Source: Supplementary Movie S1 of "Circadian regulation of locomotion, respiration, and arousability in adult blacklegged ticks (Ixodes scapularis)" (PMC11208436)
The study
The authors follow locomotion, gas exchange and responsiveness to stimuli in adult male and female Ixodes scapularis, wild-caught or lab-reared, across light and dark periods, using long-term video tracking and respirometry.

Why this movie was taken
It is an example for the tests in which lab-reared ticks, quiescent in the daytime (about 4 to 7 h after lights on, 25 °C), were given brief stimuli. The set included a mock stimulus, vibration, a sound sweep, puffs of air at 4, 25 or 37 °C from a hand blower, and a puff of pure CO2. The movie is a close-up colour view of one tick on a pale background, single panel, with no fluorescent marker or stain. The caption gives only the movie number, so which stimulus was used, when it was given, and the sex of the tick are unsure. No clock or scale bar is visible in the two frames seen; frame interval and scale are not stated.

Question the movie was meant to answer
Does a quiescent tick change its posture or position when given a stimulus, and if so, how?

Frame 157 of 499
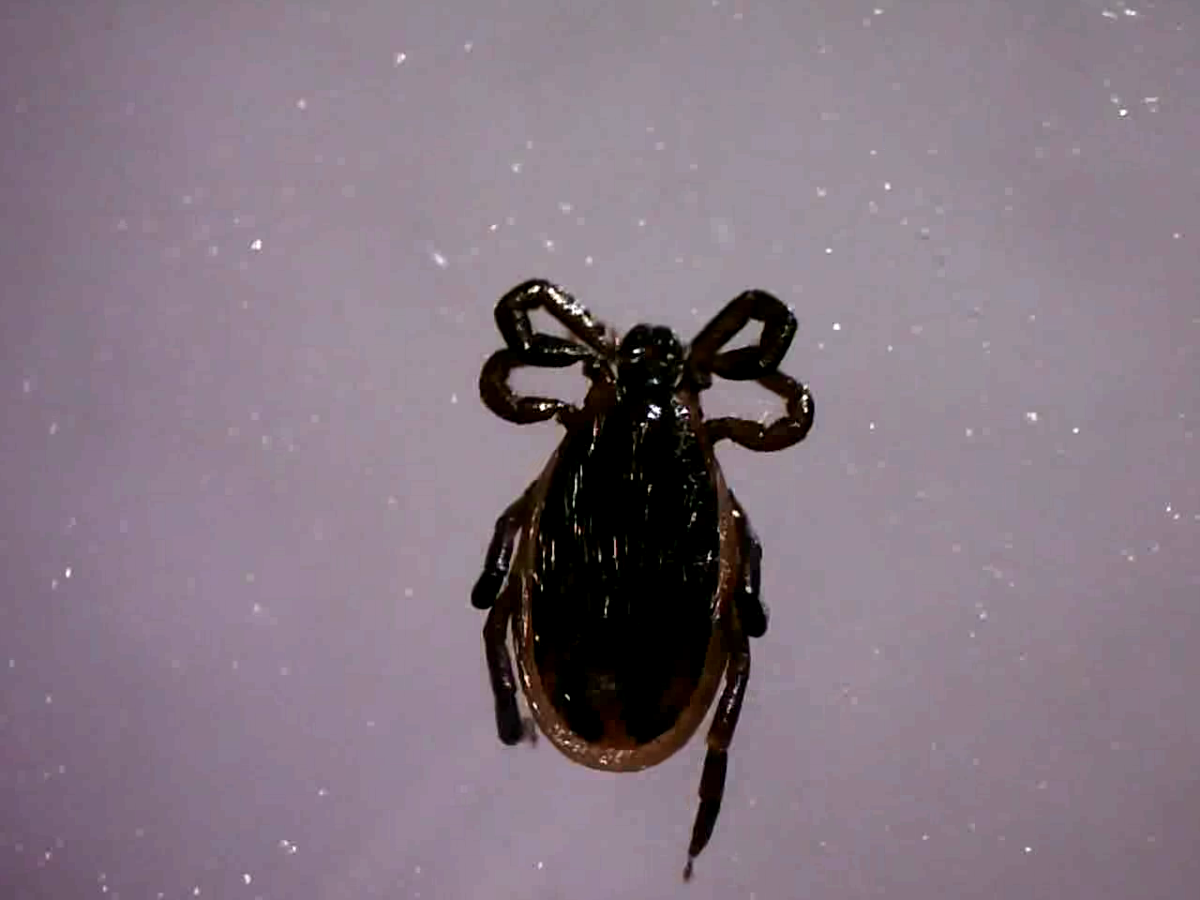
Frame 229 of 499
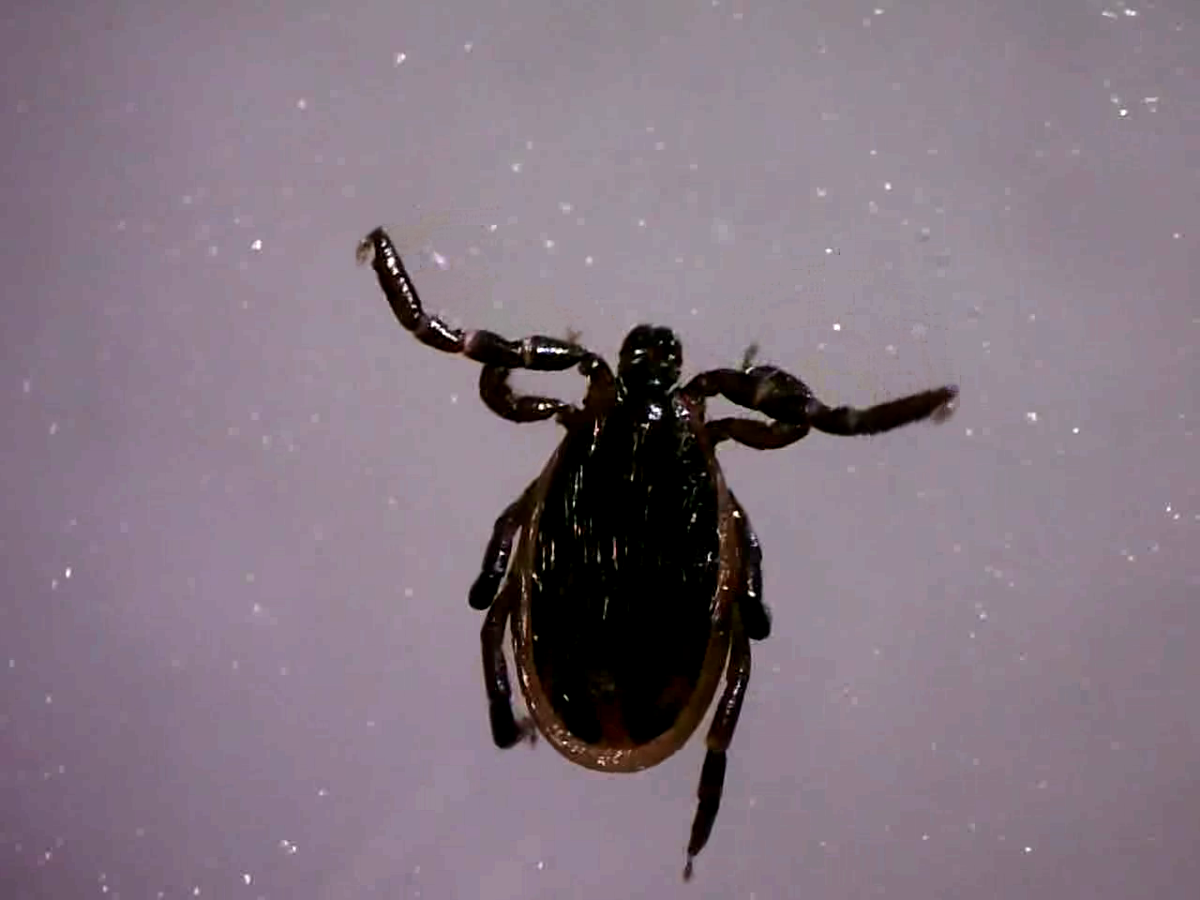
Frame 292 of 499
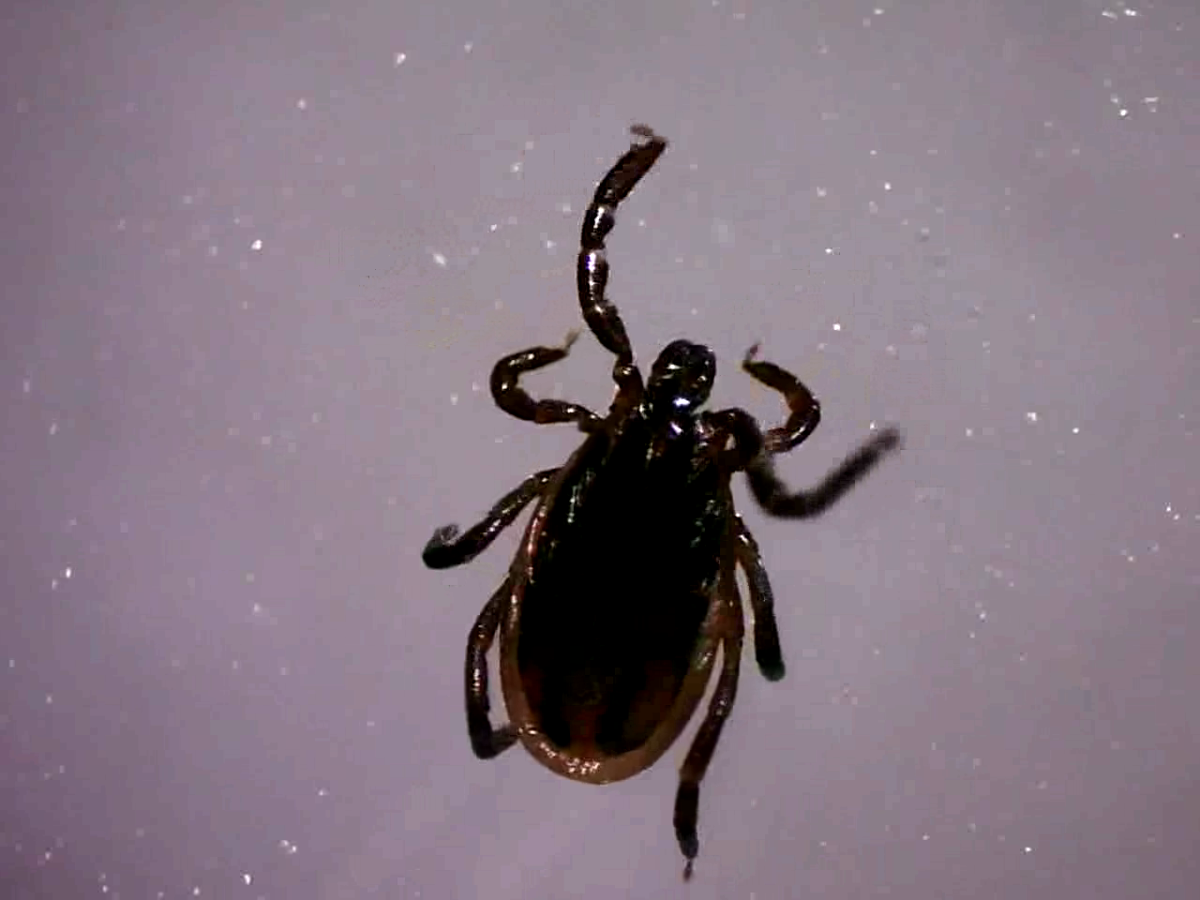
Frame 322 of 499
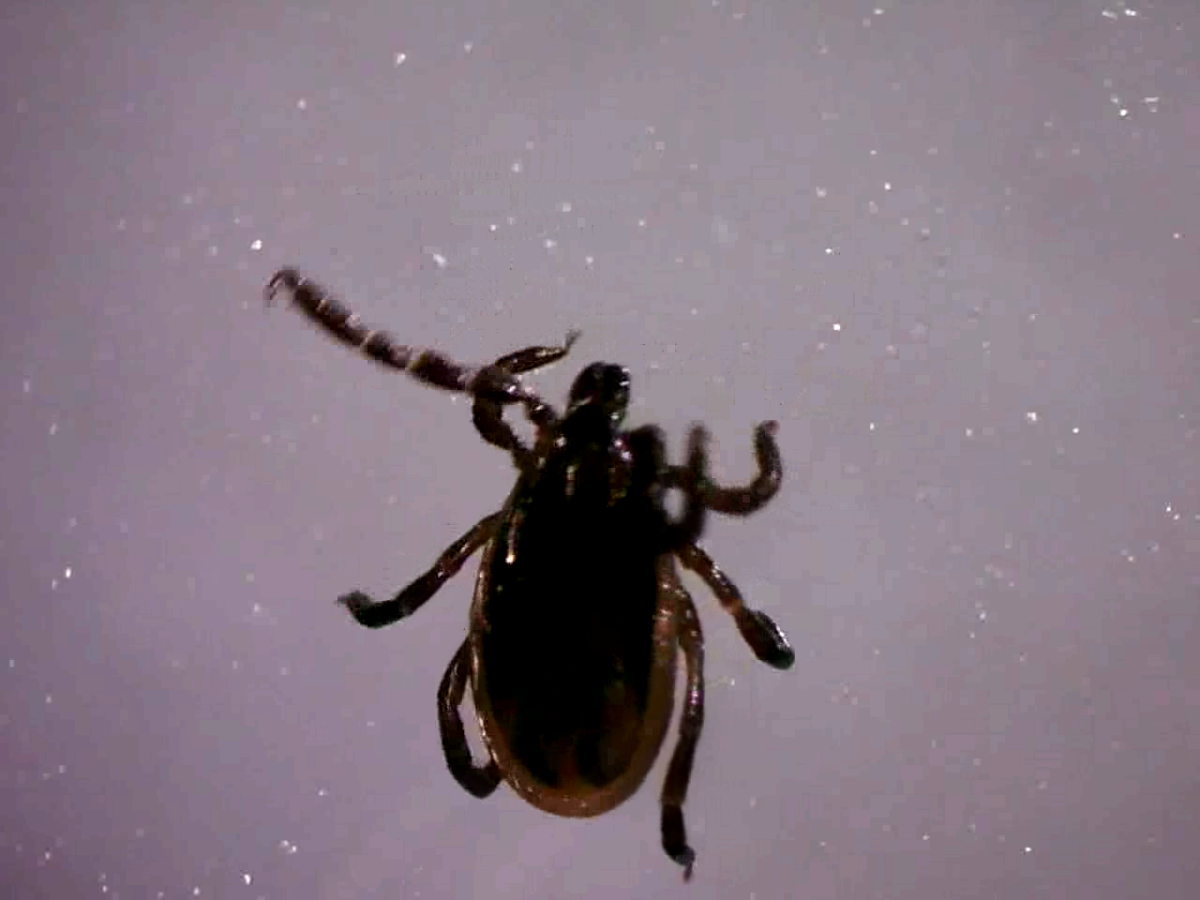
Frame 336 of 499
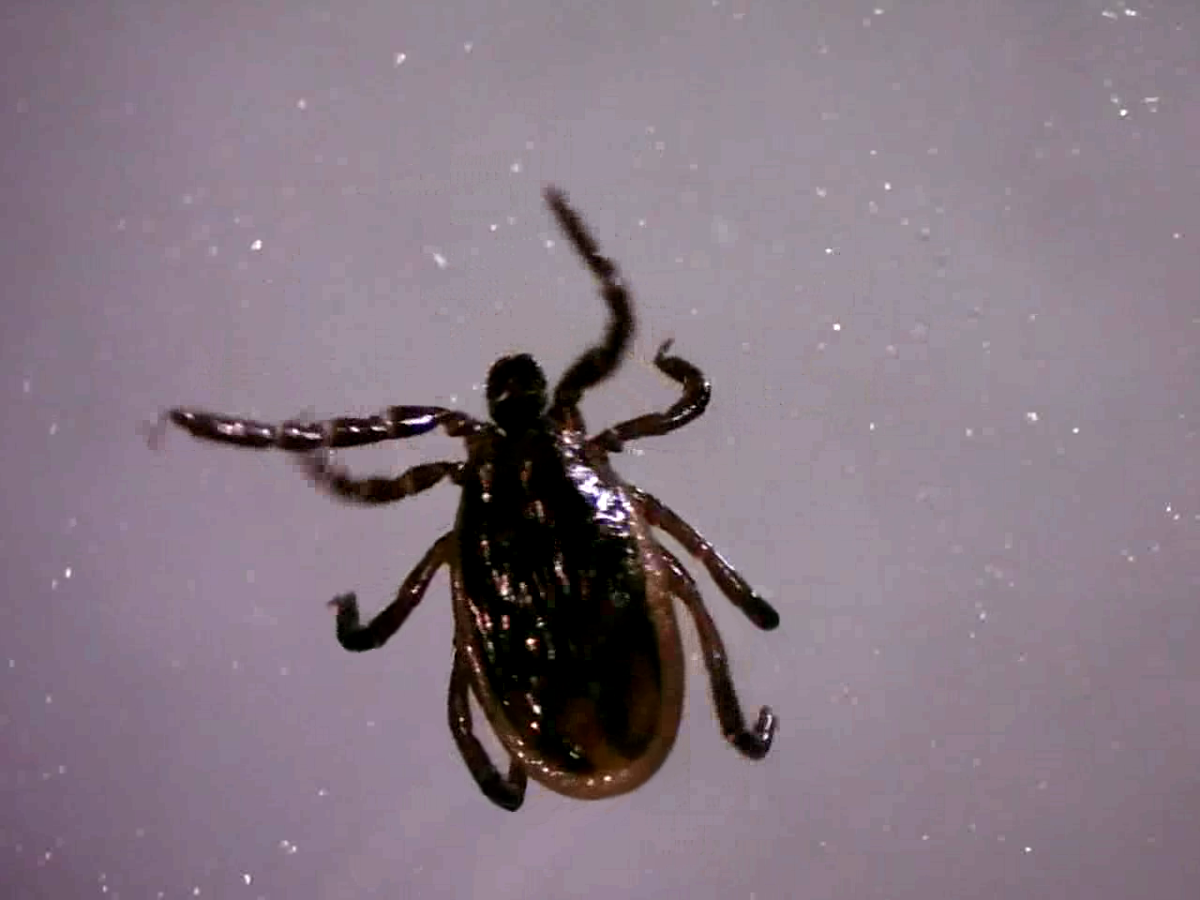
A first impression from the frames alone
Arousal recruits the forelegs first, nearly together on both sides, then desynchronises them. Seen: both forelegs unfold in near mirror image at frames 171-185 while the body and most other legs hold the resting pose. By frames 200-229 the right opens wide to the side and the left stays bent forward, and later they sweep out of step. Stepping begins only near frame 322. Established: the forelegs carry Haller's organs. Inference: one bilateral command may first expose the sensors, after which each foreleg comes under separate control, so sensing would precede the cost of walking. A shared rise in haemolymph pressure alone would not easily select one pair.

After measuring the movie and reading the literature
Breath-roused tick unfolds its front legs first
In both filmed ticks, breath made the front legs unfold well before stepping, as the paper already says, but the two front legs started nearly together in only one of the two.

Tests that failed or could not be run come first. Near-simultaneous foreleg onset was seen in 1 of 2 ticks: in the female the left foreleg starts 15-16 frames before the right. Haller's organ, haemolymph pressure and nerve commands were not manipulated or measured in either movie, and no spontaneous rousing is available. Two animals support no rule for ticks in general.

The legends say that S1 is a male and S2 a female, each roused by breath. Before the breath no leg patch moves more than 0.4 px in either movie. About 80 frames after the fogging begins, the male's forelegs start unfolding; both pass 4 px at frame 160, and the other legs do so at 232-267. Clear stepping comes at about 328-336. In the female the forelegs pass 4 px at about 107 and 121, the third and fourth legs at 142-159, and hind-leg repositioning is clear at 224-254. So forelegs before stepping holds in 2 of 2.

Several measurements go against the tidy account. In the male, the first displacement came during the breath itself: the left foreleg patch shifted 11 px and the third right leg about 7 px, more than a small turn of the whole animal explains. Whether air pushed them or the tick twitched is open. The right foreleg crept before the left at low thresholds, by 2-7 frames. Mirror symmetry was brief: by frames 173-176 the left tarsus snapped forward while the right opened slowly, within the range the first reader called mirrored. Small creep of another leg followed the forelegs by only 6-8 frames, so a general pressure rise may contribute, though it does not by itself select one pair.

The best explanation is ordinary arousal by a host cue, with the sensor-bearing legs unfolded first. That this serves sensing before the cost of walking is plausible but inferred. Posture probably contributes, since the second legs rest beneath the folded forelegs.

The source paper reports this order in words, citing these two movies, scores foreleg waving separately from walking, and plots it in Fig 4A-G; the Discussion adds no foreleg timing. Outside it, a Dermacentor ethogram lists raised first legs with a still body as the commonest unit, and breath is a known stimulus of questing. What remains beyond the paper is left-right timing, on which the two ticks disagree. The result is already in the source paper and of low interest.

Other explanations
1. Posture constraint (about 50% that it contributes): the second legs rest under the prothoracic legs in the sleep pose, and leg II R is freed only after foreleg R clears it in 2 of 2. Against: legs III and IV are not covered yet also wait.
2. General haemolymph pressure rise (about 10% as sole cause, possible contributor): for, 1-2 px creep of body and other legs 6-24 frames after foreleg onset in S1 and 11-30 frames in S2. Against, gross movement is much later and one pair is selected. Pressure was not measured, and the other legs could be held flexed.
3. Independent start of each foreleg (about 60% versus a shared trigger): S2 fits; S1 near-coincidence is one case and does not exclude it.
4. Passive push, or an immediate twitch, by the breath: explains the f70-90 shift in S1, where both remain open; does not explain the unfolding about 80 frames later (under 5%).
5. Optical artefact from condensation: real at f72-90, but sham displacement is under 0.4 px and background is stable at the onset (under 2%).

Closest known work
Nearest: PMC11208436, the source (opened). Same movies, same sequence, similar host-seeking rationale; it does not give left-right timing or onset frames. PMC9787772 (opened, passages): Dermacentor reticulatus ethogram; raised first legs with a motionless body is the most frequent unit (88.9%); other species, no rousing from sleep, no onset timing. PMC6707551 (opened, passages): breath CO2 stimulates questing and foreleg amputation greatly reduced it; no leg order. PMC10053194 (opened, passages): Haller's organ review, no kinematics. PMC5536051 (search abstract only): Haller's organ only on first legs. Left as new: descriptive frame timings in two animals, which disagree on synchrony.

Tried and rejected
Pixel-difference onsets were rejected for order because forelegs and brightness changes leak into neighbouring boxes. S2 leg II patches (134/139, 138/143) were rejected for foreleg overlap. The S2 lag with ref 105 was replaced because the left leg was already moving then. A purely rigid turn as the cause of the f70-90 shift was rejected for its residuals. Tests the claim needs that could not be run: many rousings, spontaneous rousings, Haller's organ covered or removed, pressure or muscle recordings. Frame rate unknown; the legend times against fogging at about f70 and f45 suggest 11-14 frames/s (inference). Literature searches found no closer kinematic study.

